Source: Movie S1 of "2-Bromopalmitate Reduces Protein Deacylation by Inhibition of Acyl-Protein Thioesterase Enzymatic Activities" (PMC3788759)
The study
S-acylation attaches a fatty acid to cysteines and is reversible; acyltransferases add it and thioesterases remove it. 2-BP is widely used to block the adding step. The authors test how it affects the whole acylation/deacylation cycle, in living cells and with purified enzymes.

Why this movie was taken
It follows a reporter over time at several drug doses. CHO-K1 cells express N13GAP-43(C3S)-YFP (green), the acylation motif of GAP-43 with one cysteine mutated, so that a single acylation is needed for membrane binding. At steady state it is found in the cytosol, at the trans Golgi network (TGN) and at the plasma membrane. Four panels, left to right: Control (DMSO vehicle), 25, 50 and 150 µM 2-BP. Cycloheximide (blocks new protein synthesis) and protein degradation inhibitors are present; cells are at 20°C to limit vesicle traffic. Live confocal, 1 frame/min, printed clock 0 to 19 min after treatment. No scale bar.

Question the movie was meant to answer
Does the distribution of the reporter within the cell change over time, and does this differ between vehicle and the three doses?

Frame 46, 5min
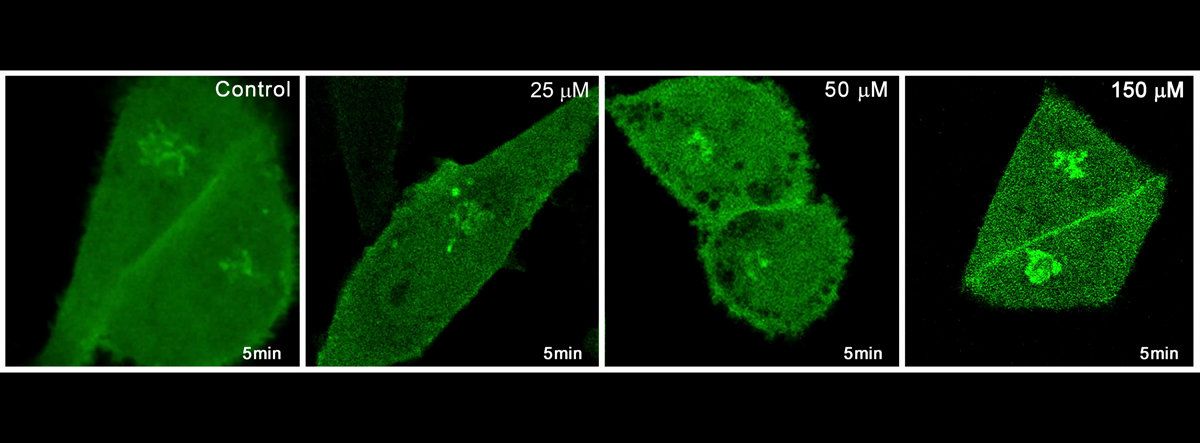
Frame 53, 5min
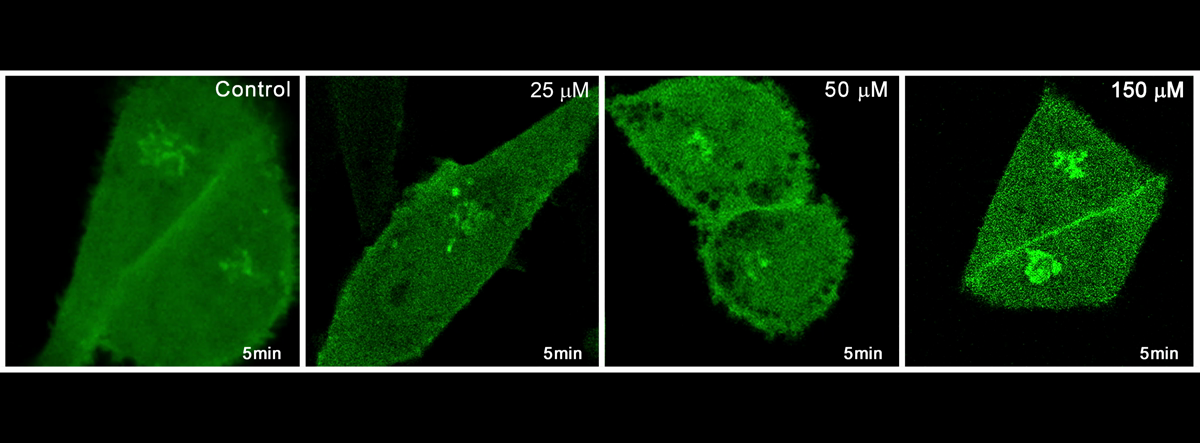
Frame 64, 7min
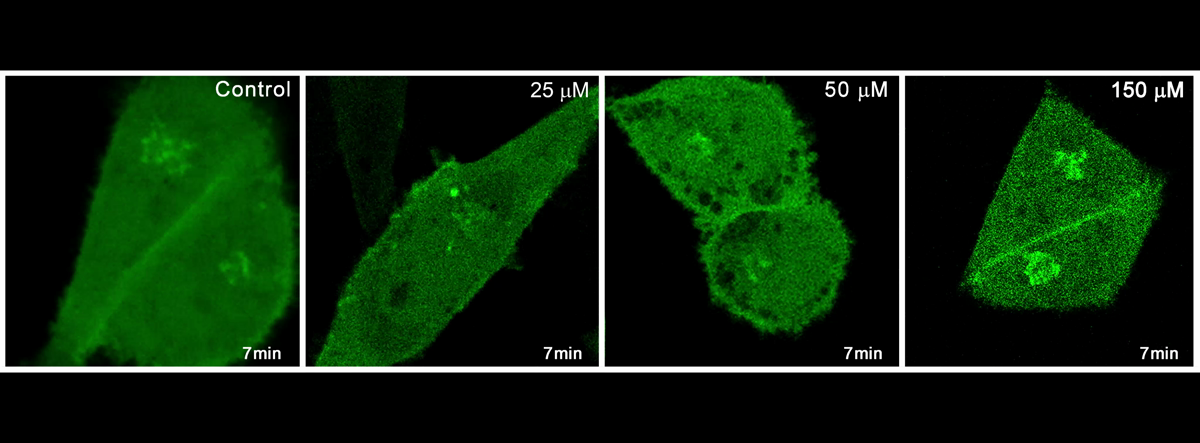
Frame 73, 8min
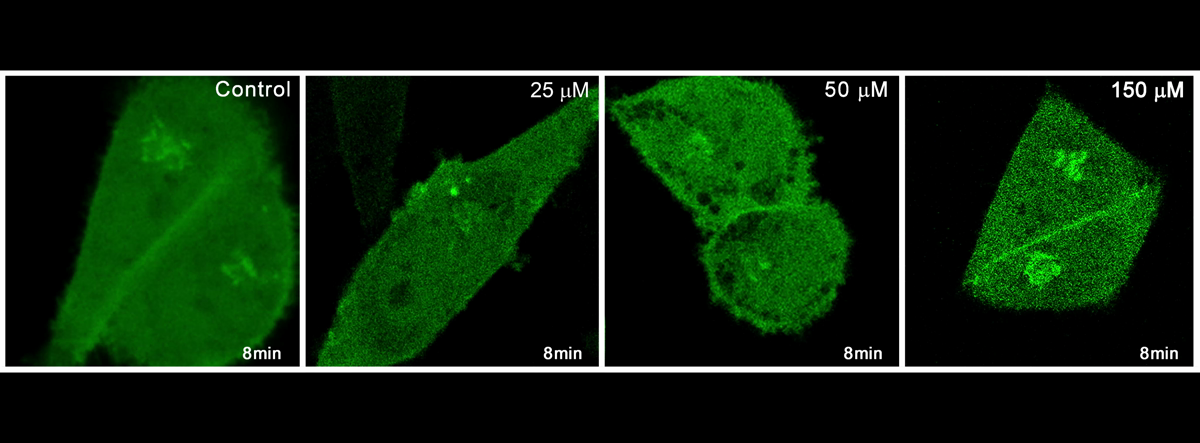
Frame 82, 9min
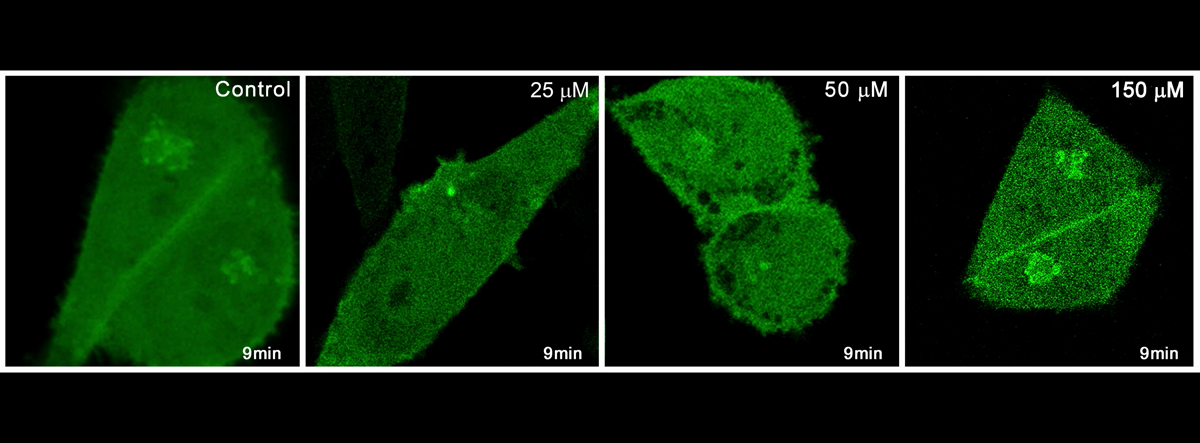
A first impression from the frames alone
Inverse dose order of TGN loss, with a lag at 150 µM rather than a uniformly slow decline. The frames show the 25 µM central TGN passing half of its starting contrast near 5 min, 50 µM at about 6-7 min and 150 µM near 10 min. Both 150 µM cells keep bright TGN pools to about 6 min, then drain together until almost nothing is left by 17 min. A drug that blocks only acylation should drain the TGN no later at a higher dose. Slowed thioesterases would explain slower loss, but constant partial inhibition predicts a shallower fall from the start rather than a plateau followed by a fall at near-ordinary speed. Inference: thioesterase inhibition may be early and later relieved, for example by drug partitioning or metabolism. Alternatively, drug delivery is delayed at high dose by aggregates or lipid binding, or display clipping hides the early fall. The two cells share one field and are not independent repeats.

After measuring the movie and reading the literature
Early delay at top dose cannot be timed
The reporter left the Golgi more slowly at higher drug dose, as the paper already reports, but whether it first held steady at the top dose cannot be settled from this movie, because its 0-minute and 3-minute pictures there are the same image and its Golgi is overexposed.

What cannot be tested comes first: the original unclipped series is not available, and nothing in the movie measures drug entry or enzyme activity. The cause of any delay is therefore open.

The reporter stays on the trans Golgi network only while it carries its one fatty acid. With re-acylation blocked, its loss from that compartment reads out removal of the acid. In 5 of 5 treated cells loss came later at higher dose: half-times of 4.6 min at 25 µM, about 8 min at 50 µM and about 10.3 min at 150 µM. There is one field per dose, and 1 of 2 control cells also lost more than half its contrast, so the movie alone does not prove the order. The source paper does report it, with half-lives of 3.5, 5.4 and 8.8 min.

Both 150 µM cells, and none of the three lower-dose cells, seem to hold before falling. Two faults sit on exactly those minutes. The pictures at 0 and 3 min are one image: 1 of 190 pairs in that panel and 0 of 570 elsewhere. The independent pictures at 1 and 2 min are 18-29% lower. Also, about 27% of Golgi pixels are clipped there, and simulated clipping alone gives an apparent lag of 1.5-2.5 min.

These faults do not disprove a delay. Dropping only the copied point leaves it. The answer turns on where the picture belongs: placed at 3 min, with the disturbed earlier minutes set aside and clipping modelled, 0-0.5 min of lag remains; placed at 0, about 3 min remains. Image similarity favours 3 min, but that is inference. After minute 4 the bottom cell keeps a short lag of 0.5-0.75 min that correction does not remove.

The paper's Fig 2C, from other 150 µM cells, shows a shoulder above the authors' single exponential. Read by eye, a lag of about 3 min fits better, even after allowing for control drift. The authors do not discuss it, and I do not know whether those data were clipped.

The reader's explanation, inhibition that is later relieved, is untested. Its premise is also incomplete: the uncompetitive inhibition of APT1 in Fig 7 could slow a saturated early phase and spare the late rate without any relief. That model fits Fig 2C better than plain exponentials but worse than free lags. Late drug delivery is also open, since drug was added during acquisition.

Verdict: the dose order is known from the paper. The delay in this movie cannot be timed; a true one at 150 µM is about as likely as not.

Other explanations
1. Thioesterase inhibition that is early and later relieved (reader's lead inference): about 0.05. Untested.
2. Steady uncompetitive inhibition of a partly saturated thioesterase: about 0.15. The reader's claim that constant inhibition must give a shallower fall from the start holds only for first-order decay. Fig 7 shows Km 0.26 to 0.14 mM and Vmax 1.9 to 0.9 µM/min with 50 µM 2-BP, and 100 µM leaving roughly 15% of APT1 activity (bars by eye). That lowers a saturated early rate and spares the late one. On eye-read Fig 2C this shape gives AIC -314.5 against -284.6 for plain exponentials. AGAINST: free lags fit better (-338.5), the strict dose-linear form is worse (-300.2) and its fitted saturation value sits in an arbitrary range; saturation in cells is unproven.
3. Late or uneven drug delivery at high dose: about 0.2. 2-BP was added during acquisition; no delivery marker.
4. Focus change or disturbance in minutes 1-2: about 0.4 for the early dip. AGAINST: border ridge contrast is steady, 1.77-1.82. FOR: TGN shape and footprint change; the Fig 2C control drifts up about 10% early.
5. Cell-to-cell variation: open in the movie, 1 field per dose; the paper's n = 6 carries dose order.
6. Bleaching, focus or drift: not excluded as a contributor, since 1 of 2 control cells lost over half its contrast. The paper's own control curve falls only to about 0.9 by 30 min, and GalNAc-T stays at 50 µM.

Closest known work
Nearest: PMC3788759 (opened, the source): same reporter, doses and inverse order, explained by thioesterase inhibition, fitted with one exponential; no mention of a lag or of the repeated picture. Left as new: only the unremarked shoulder in Fig 2C (not established here) and the technical note on the movie. PMC2994833 (opened in passages): same lab and reporter, TGN half-life 6 min in 2-BP, already suggests 2-BP may inhibit APT; no dose series in the passages read. PMC4755737 (abstract in a check, passages): N-Ras palmitate turnover is unaffected by APT1/2 knockdown or inhibition and ABHD17 enzymes act instead, so in-cell slowing need not be through APT1/2; 2-BP was used at a single dose, 100 µM. Eight searches in all showed no report of a high-dose lag; they cover titles and abstracts of open papers only.

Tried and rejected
First script failed on an import. A smoothed coefficient-of-variation measure failed in control because the cell edge entered the box. I first thought removing the repeat would remove the lag; it does not. The 30th-percentile ratio still gives 1-2 min of lag after minute 4; clipping precedes resizing, so it is not fully safe either way. The unclip model over-predicts clipped pixels in the top cell (0.39-0.48 against 0.27 seen) and probably over-corrects it; it matches the bottom cell (0.23-0.28 against 0.26, shapes 2-3), where a 0.5-0.75 min lag after minute 4 survives with AIC gain 12-16. With shape 1 the post-4 min lag is 0 (top) and 0.5 (bottom). Early points removed from the 25 µM cell can also yield lags (dropping 1-3: 1.75 min, gain 31), so lags from gapped series are fragile. Bright spot in the 25 µM panel excluded: half-time 14.3 min, a separate structure by position. Fig 2C was digitised by eye; its 25 µM series also shows a small lag (0.75 min, gain 10.8).

